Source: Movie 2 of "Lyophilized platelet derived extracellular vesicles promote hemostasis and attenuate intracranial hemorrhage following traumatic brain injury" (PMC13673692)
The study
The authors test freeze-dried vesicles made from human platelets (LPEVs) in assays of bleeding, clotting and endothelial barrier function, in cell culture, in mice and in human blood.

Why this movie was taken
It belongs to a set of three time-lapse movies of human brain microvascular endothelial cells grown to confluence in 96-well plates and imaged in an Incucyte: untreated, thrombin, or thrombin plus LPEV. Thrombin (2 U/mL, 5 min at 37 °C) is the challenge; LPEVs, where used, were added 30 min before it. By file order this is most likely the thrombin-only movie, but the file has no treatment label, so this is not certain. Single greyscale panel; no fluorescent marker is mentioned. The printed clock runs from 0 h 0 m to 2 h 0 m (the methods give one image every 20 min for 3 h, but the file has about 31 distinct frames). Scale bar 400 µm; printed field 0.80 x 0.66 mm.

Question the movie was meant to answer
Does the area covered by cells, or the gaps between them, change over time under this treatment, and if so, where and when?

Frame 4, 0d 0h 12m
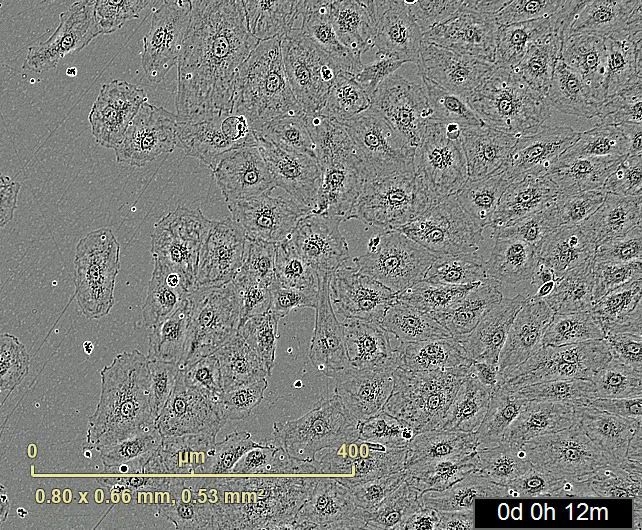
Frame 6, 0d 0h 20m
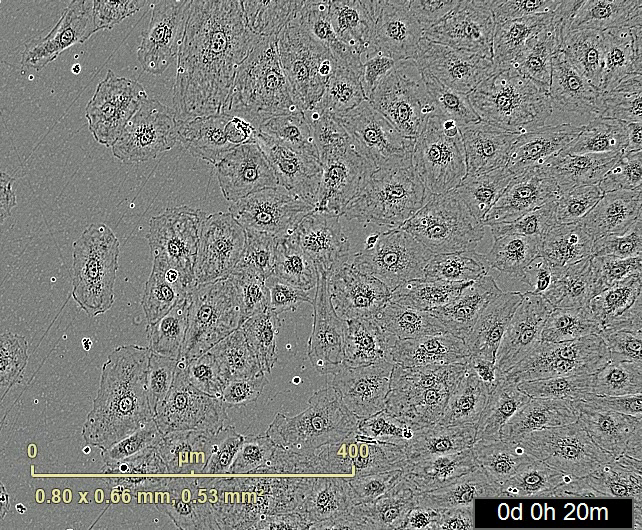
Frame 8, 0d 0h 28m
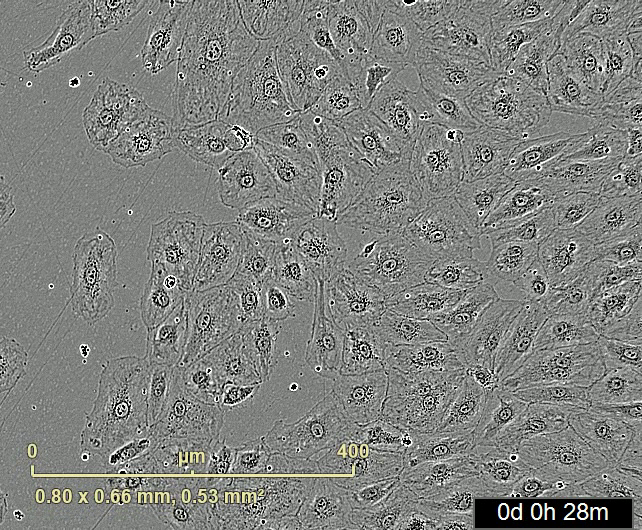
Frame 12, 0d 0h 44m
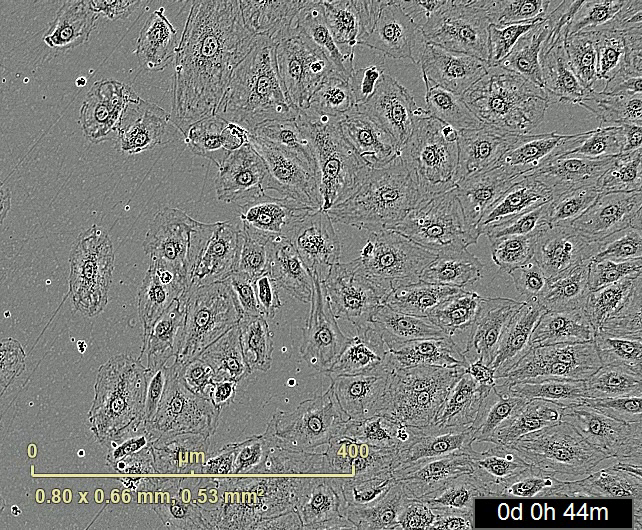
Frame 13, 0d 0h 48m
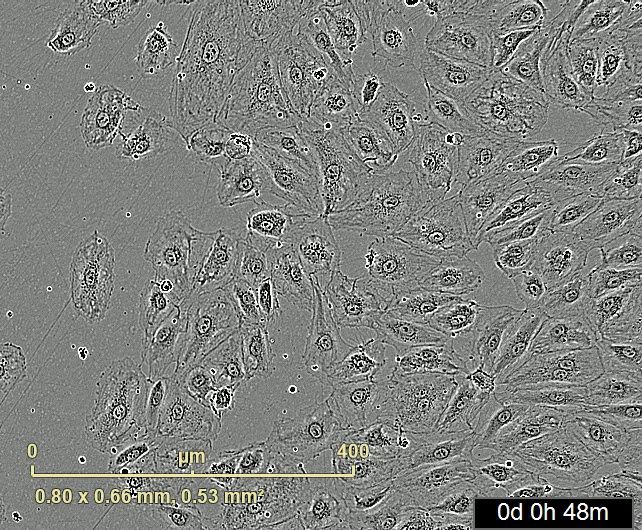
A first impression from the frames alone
A rosette forms around an early-contracting cell, but the cell is neither extruded nor relaxed in two hours. Seen: the hub cell starts to compact by about 8-20 min, before the net opening of the sheet at about 32 min. Neighbours stay pointed toward it, some by thin strands, and it remains compact and attached at 2 h while many other cells respread. Known: in epithelia, neighbours arranged radially around a shrinking cell are typical of extrusion. Inference: this may be a stalled extrusion, or a stable contractile anchor that concentrates pull from its neighbours. The triangular cell toward the top also contracted early but flattened later, so early contraction alone does not fix the outcome. The radial arrangement was already partly present at time zero.

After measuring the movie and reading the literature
Brightening body in a star that already existed
In one star-shaped group of brain endothelial cells, a small central body becomes granular and sharply outlined at 16–20 minutes and stays so for two hours, but the star was largely there from the first frame, and whether the body is a live contracted cell, and whether it pulls on its neighbours, is untested.

First, what cannot be tested here: whether the hub is alive, whether it pulls, and whether thrombin causes its change. There is one hub, in one movie, without a marker.

A small granular body lies where several spindle-shaped and binucleate endothelial cells meet. It is there for all two hours and moves only with the sheet. Its one clear change is abrupt: high-contrast area is 99–127 um2 to 16 min, 385 at 20 min and 872 at 32 min, a local rise larger than at all 316 control points, before gaps open clearly (36–64 min). That part of the first reading holds.

Two parts do not. The body was already small at time zero and never shows a nucleus; the film records brightening and roughening, not a spread cell shrinking. And the rosette does not form around it: radial order was at the 99th percentile of 673 control points beforehand. It rises from 0.28 to 0.41, but about 8% of control points rise as much. Of eight neighbouring nuclei, five end nearer and three farther. Gaps beside the hub are fewer than at most places but not exceptionally so (10th percentile).

Does failure to relax imply a stalled extrusion or an anchor? In MOESM2, 5 of 29 high-contrast bodies were granular with hidden nucleus at 48 min; 4 of 5 respread by 120 min and 1 of 5, isolated, did not. So a nucleus-free look need not mean death, and persistence needs no rosette. But this count also tells against a simple live-cell reading: most such cells recover, and all five began as spread cells, unlike the hub. I put a live, slow-to-recover cell at about 50%, and a dead cell or debris at about 35%.

The untreated movie is quiet. By elimination against the legends the main film is probably thrombin plus LPEV; that label is inferred, and starting densities differ too much to compare frequencies.

The paper's text and legends report whole-well gap area and permeability; I found no single-cell description. The Fig. 1G images could not be opened. Nearest known is thrombin-driven retraction and recovery in HUVEC (PMC4320108); the neighbour advance that marks extrusion (PMC7810754) was not seen.

Verdict: a real early, persistent change in one body at a pre-existing vertex; extrusion and anchoring are not supported. A viability dye and longer film would settle its identity, and ablation its tension.

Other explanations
(a) Dying or dead cell, or debris, retained in the sheet (about 35%). For: small and nucleus-free from frame 1, irregular and granular, never relaxes, unlike 4 of 5 granular cells in MOESM2. Against: abrupt contrast change at 16–20 min in a body fixed to the sheet, in step with early contraction elsewhere; outline keeps changing.
(b) Slow or stalled extrusion (about 9%; overlaps a). For: persistent compact body with radial neighbours; fewer gaps around it than most places (10th percentile). Against: radial layout came first; no shared approach of nuclei; no closure over it or lifting seen. Two hours of one focal plane cannot exclude it.
(c) Contractile anchor concentrating pull (about 6%). For: radial score rises 0.28 to 0.41 after the hub changes; 5 of 8 nuclei nearer. Against: about 8% of control points rise as much; 3 of 8 recede; hub does not move. No force readout.
(d) Drift, focus or splicing: rejected. Drift of about 18 px was followed; only the last frame repeats; the jump is local.

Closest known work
Nearest: PMC4320108 (passages opened), live HUVEC after thrombin: centripetal retraction, recoil of pre-existing fibres, small transient gaps closed by lamellipodia. Same: contraction, gaps, recovery. Differs: GFP-actin; no persistent hub in the passages read. What is left as new: one body that stays granular for 100 min at a radial vertex.
PMC7810754 (passages opened), MDCK apoptotic extrusion: neighbours' lamellipodia move toward the dying cell, plus actin cables; ablation of radial cables gives recoil. Same: compact cell with responding neighbours. Differs: epithelium, caspase and actin markers, closure completed.
PMC8478414 (passages opened), confined fibroblasts align radially at a pattern edge, needing contractility and adhesion, without directed migration. Differs: 48 h, no hub cell.
PMC6497229 (abstract only), gaps favour three-cell vertices. Differs: no hub cell.

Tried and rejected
First gap metric (threshold 11) and first hub-area thresholds were saturated and were replaced; the strict area measure, in a fixed window, also registers the rounding and recovery of cell A (819 to 1936, then 880 um2). First control crops missed the intended cells, redone. My earlier reliance on one hand-picked persistent cell was replaced by a census, which went against me: 1 of 5 persisted, so I lowered the live-cell probability from 70% to 50% and raised dead cell or debris. The main-movie census showed only the first 36 of 75 detected bodies (upper field, hub not included), so it gives no frequency. Automatic compact-body counts in the main movie include ordinary nuclei and are not used. An unmatched gap comparison was replaced by drift-following controls. Ten searches of titles and abstracts found no paper on stalled endothelial extrusion under thrombin; that is weak evidence of absence.

